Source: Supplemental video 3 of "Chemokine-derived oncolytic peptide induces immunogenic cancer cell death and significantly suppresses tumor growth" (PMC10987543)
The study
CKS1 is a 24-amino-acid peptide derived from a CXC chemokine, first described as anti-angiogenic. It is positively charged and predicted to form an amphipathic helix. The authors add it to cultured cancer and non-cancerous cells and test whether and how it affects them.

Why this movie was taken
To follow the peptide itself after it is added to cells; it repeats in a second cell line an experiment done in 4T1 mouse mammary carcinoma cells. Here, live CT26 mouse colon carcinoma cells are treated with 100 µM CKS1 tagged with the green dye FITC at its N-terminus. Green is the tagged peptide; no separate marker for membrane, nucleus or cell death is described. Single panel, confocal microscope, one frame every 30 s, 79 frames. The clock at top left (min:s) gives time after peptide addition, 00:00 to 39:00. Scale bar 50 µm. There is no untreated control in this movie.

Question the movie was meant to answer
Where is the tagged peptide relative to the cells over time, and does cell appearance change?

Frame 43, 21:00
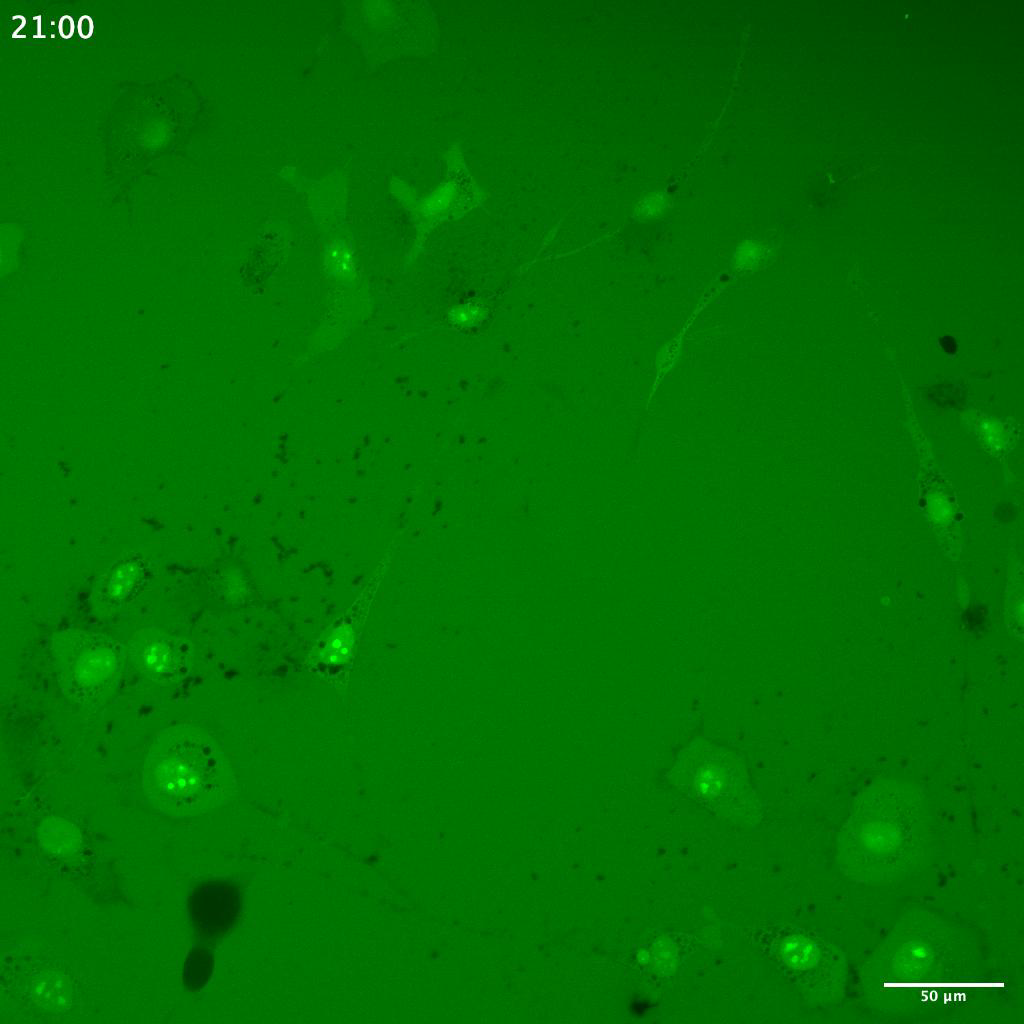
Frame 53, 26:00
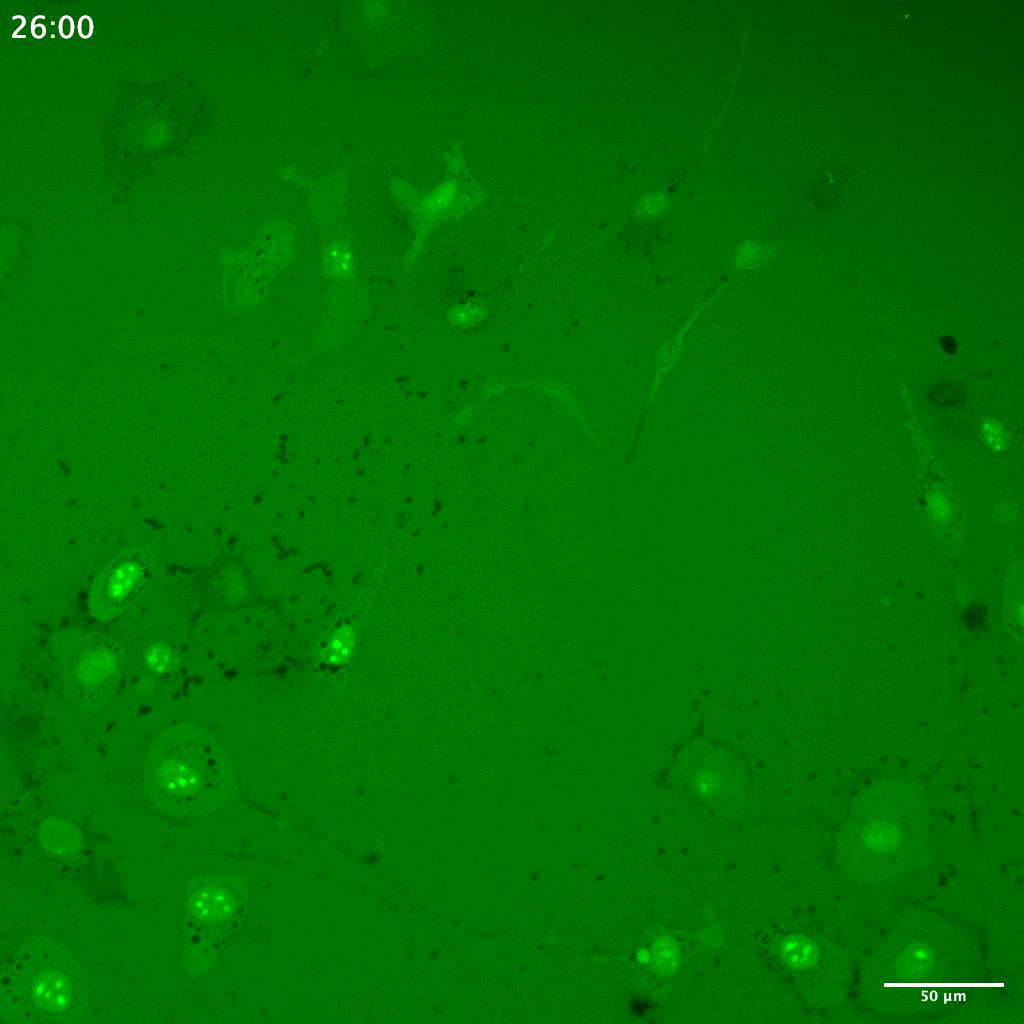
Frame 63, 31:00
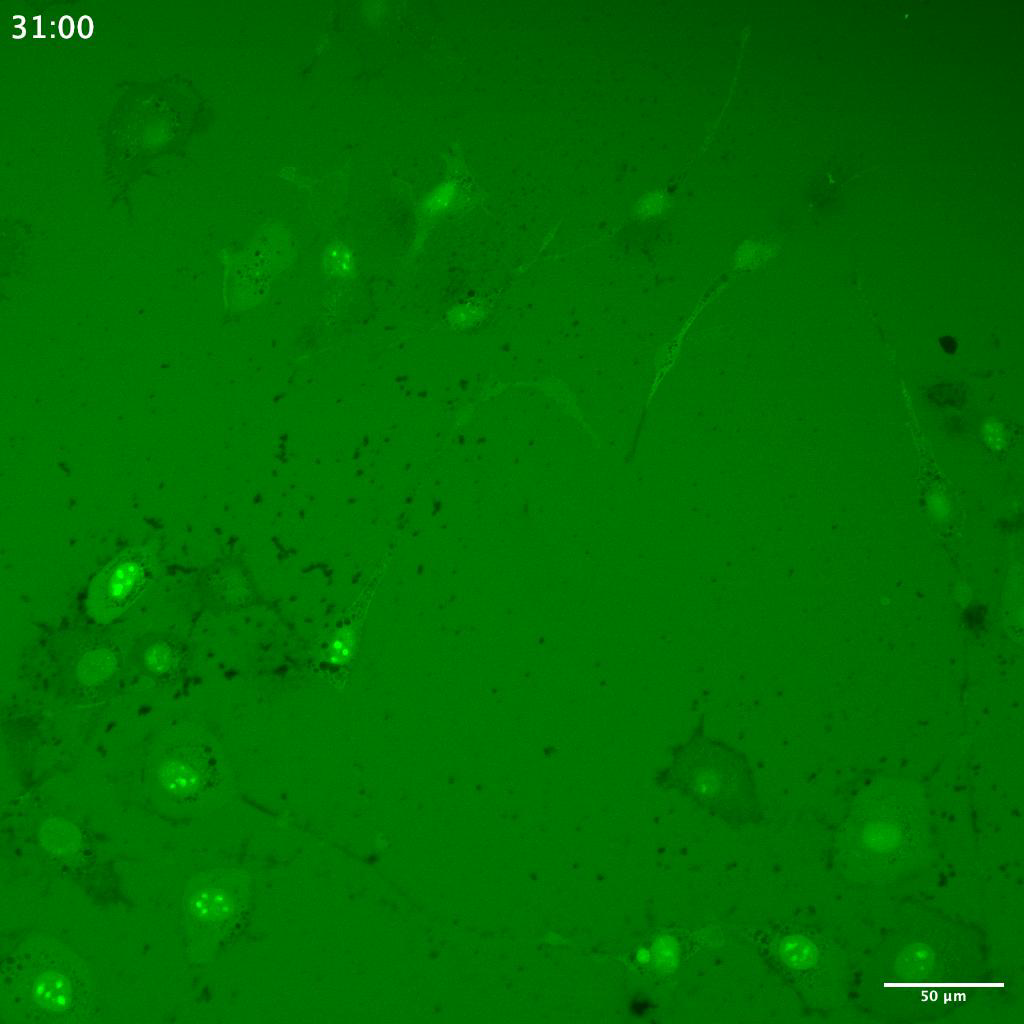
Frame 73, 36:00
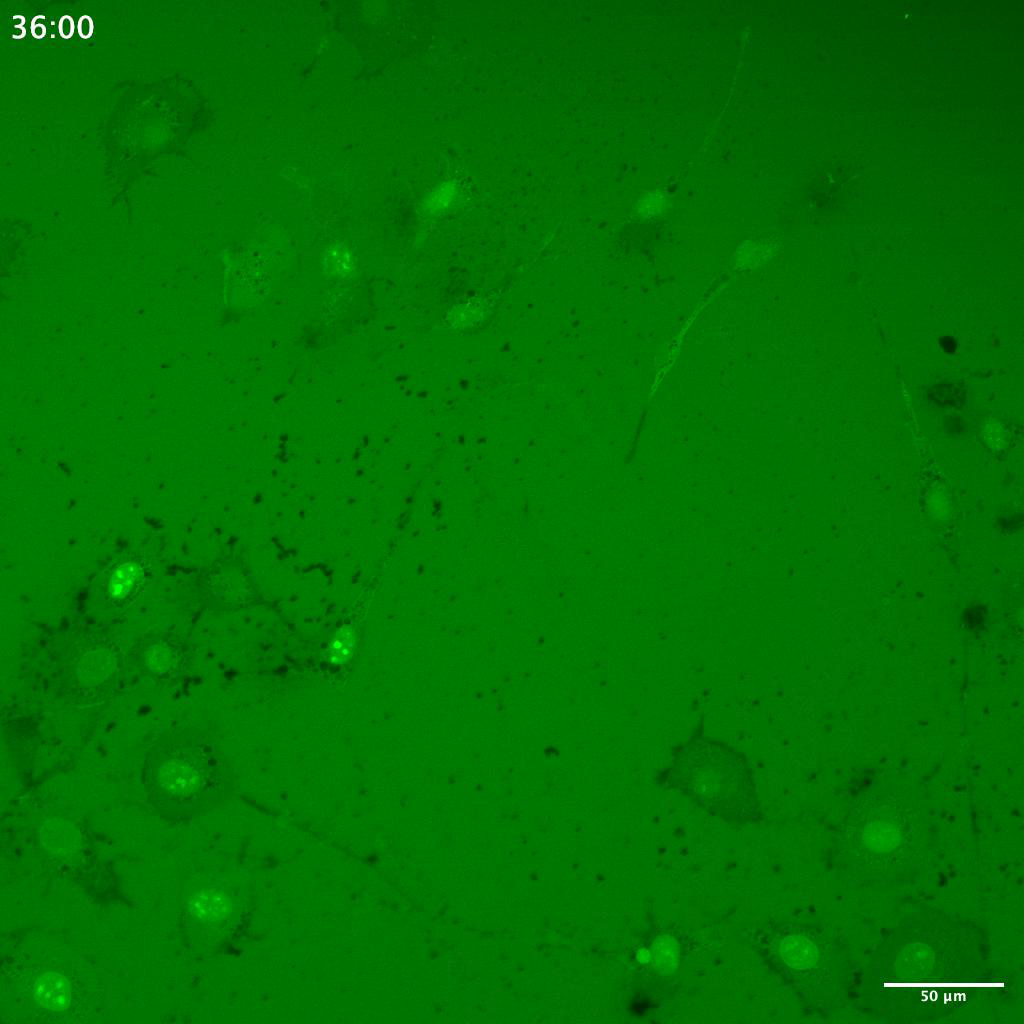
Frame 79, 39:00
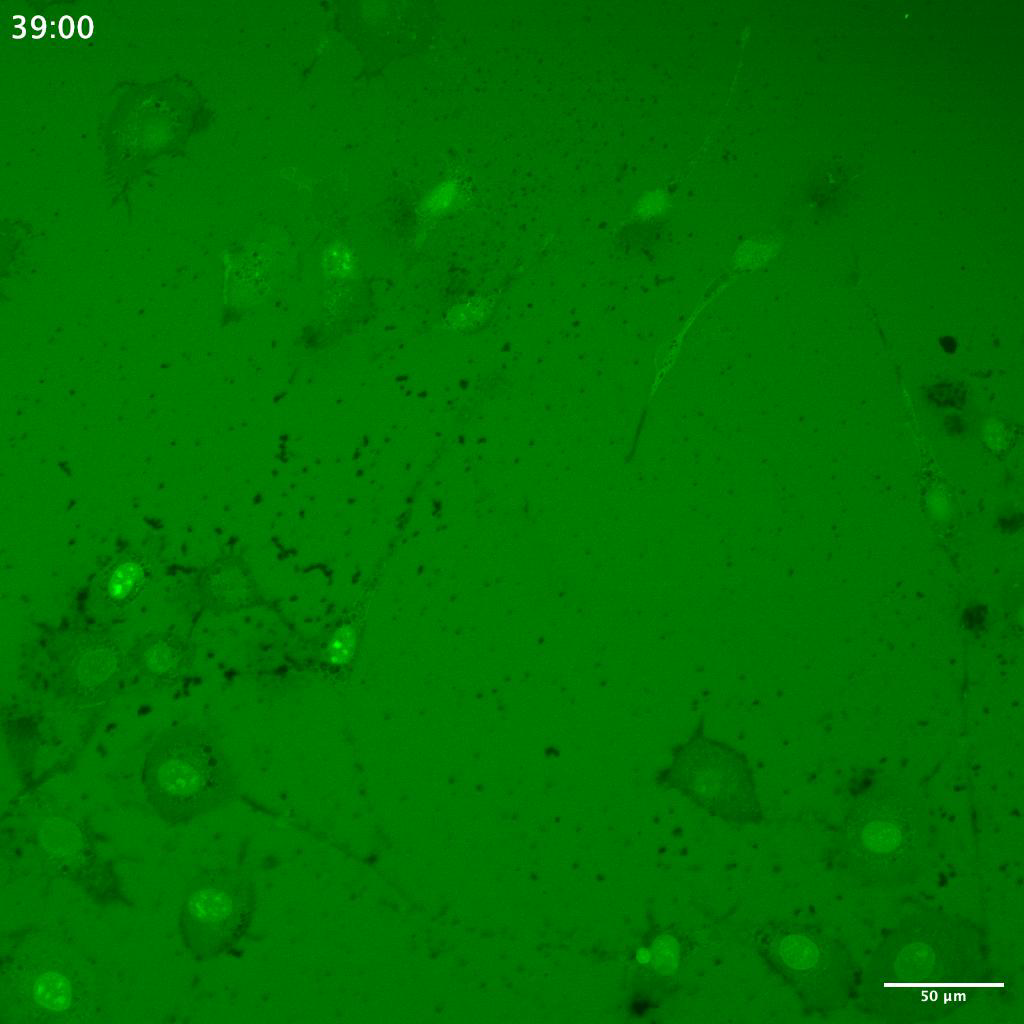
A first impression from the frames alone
Cytoplasm switches from peptide-rich to peptide-poor relative to the bath. Seen: cytoplasm that rose above medium level later falls below it, in some cells within 1-2 min, leaving a dark ghost with a sharp or spiky outline. Simple equilibration after binding material is lost would end at bath level, not below it. Inference: a second, larger rupture may release soluble binders, leaving a dense insoluble residue that excludes volume. Self-quenching of crowded FITC or collapse of the cell would look similar.

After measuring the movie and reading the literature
Dying cells first hoard, then lose, the peptide
In 11 of 19 followed cancer cells, the cell body stayed brighter than the surrounding peptide solution for about 5-18 minutes and then became darker than it, which would fit a late burst that empties the cell, although the burst and the peptide were never filmed together.

The movie lacks the test that would settle the cause: tagged peptide and a cytosolic marker in the same cell. What follows separates what is seen from what is inferred.

Seen. After FITC-CKS1 enters, CT26 cytoplasm becomes slightly brighter than the bath. In 11 of 19 traced cells it later ends clearly darker, at 0.88-0.95 of local bath, outside the 0.973-1.030 range of sixty plain bath patches. Three end within that range at 0.98, and five stay above bath, so this is common but not universal. The fall comes at 18-35.5 min, after 5-19.5 min above bath. Neighbours do not change at the same instant, and nothing shifts. In 8 of 8 cells examined all sectors fall within a minute of each other. The fall is less abrupt than the first reader wrote: the steepest minute holds a median of about 40% of it, and 4 of 14 cells lose at least 70% in two minutes. The dark spiky margin is present before the fall in several cells.

In the single 4T1 FITC experiment, two cells switch clearly and a third at the end; their ghosts are deeper, near half of bath in the best-measured cell, and form over about five minutes. The authors print such a ghost in Fig 3B without comment.

Inferred. The authors' calcein movie shows one 4T1 cell dimming for about nine minutes while swelling, then emptying in about a minute and a half, with puncta left behind. A late burst that removes contents holding the peptide would give the order seen here, and one bleb beside cell G keeps its peptide while G loses it. That is one cell and one bleb.

Against. Many falls are gradual, so leakage through the first breach remains a real rival. Published CT26 calcein loss is half complete near 19 min, earlier than the median fall at 28. No outward puff was seen. Two cells, N and Q, fall measurably yet stay above bath. TEM shows sparse cytoplasm rather than dense residue, and slow deepening in 4T1 could include quenching. Excluded volume is therefore plausible, not shown.

Known. The source paper already reports swelling, bursting and release of cytosol. Permeability before final lysis is known in pyroptosis, and peptide entry has been timed against calcein loss in bacteria. What is left is a measured two-phase peptide signal in a published movie: a new case of a known kind. Imaging FITC-CKS1 with a soluble fluorescent protein and an uncharged bath dye would decide.

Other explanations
1. Gradual leakage of binders through the first breach, without a distinct second rupture. For: only 23-64% of the fall is in the steepest minute; nuclei decline continuously from before the step. Against: long plateau in several cells, sharp falls in G, I, R, S, synchrony across sectors. 20%.
2. Self-quenching of crowded FITC. For: intensity alone cannot exclude it, and it could deepen the slow 4T1 ghost. Against: the brightest compartment, the nucleus (up to 1.9 x bath in CT26, 2.5 x in 4T1), brightens without quenching and declines alongside the cytoplasm. 8% as main cause.
3. Photobleaching of retained peptide. For: nuclei fade under constant imaging. Against: steps at different times in each cell; cannot by itself take a bath-accessible space below bath. May add to slow decline. Under 5% for the step.
4. Collapse, thinning or focal shift of the cell. For: section thickness unknown, no z data. Against: no lateral shift, neighbours unchanged, and thinning alone leads toward bath. 7%.
5. Bare footprint on peptide-coated glass. For: dark specks and dark margins exist before the step. Against: the same interior pixels were above bath for minutes; the 4T1 ghost is a deep ring round a nucleus. 8% for part of the deficit.
6. Display scaling, compression, splice: rejected for the step; absolute depth remains uncertain.

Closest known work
Nearest, opened: PMC10987543 (source). Same peptide, same cells; burst and release of cytosol already reported, ghost printed in Fig 3B. Left as new: a measured peptide-versus-bath trace, the above-then-below order in 11 of 19 CT26 cells, and the entry-to-fall delay.
PMC6294780 (passages opened; single-cell pyroptosis): early permeability and swelling up to about 10 min before total lysis. Same two-stage order; gasdermin trigger, no labelled agent in the bath.
PMC11292251 (passages opened; Rh-R9 and calcein in E. coli): peptide entry and calcein leakage timed in the same cell, the test missing here; bacteria, no below-bath phase in the passages read.
PMC4741498 (passages opened; LTX-315, A375): rapid lysis with extrusion of cytoplasm within 15-60 min; no peptide-versus-bath trace in the passages read.
PMC10987646 and PMC10307626 (NINJ1; search abstracts only, not opened): terminal rupture is often an active step in other death types.

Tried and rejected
Nuclear brightening at the step: vanished on alignment. Halo of released peptide: outside ring / far bath 0.992-1.003, no rise. More retained blebs as controls: only G's was clear among 14 cells. MOESM1 blebs as a residue-free control: they end at about 0.8 inside the cell's dark halo, inconclusive. MOESM5 calcein, 117 cells: median 52% lost in the steepest minute from a median 75% level; onset confounded by early fading and blur, not used as proof. Universal sharp step: rejected, steepest minute holds a median of about 40% of the fall. Automatic map of switched pixels: includes masks that did not cleanly exceed bath; replaced by cell traces.

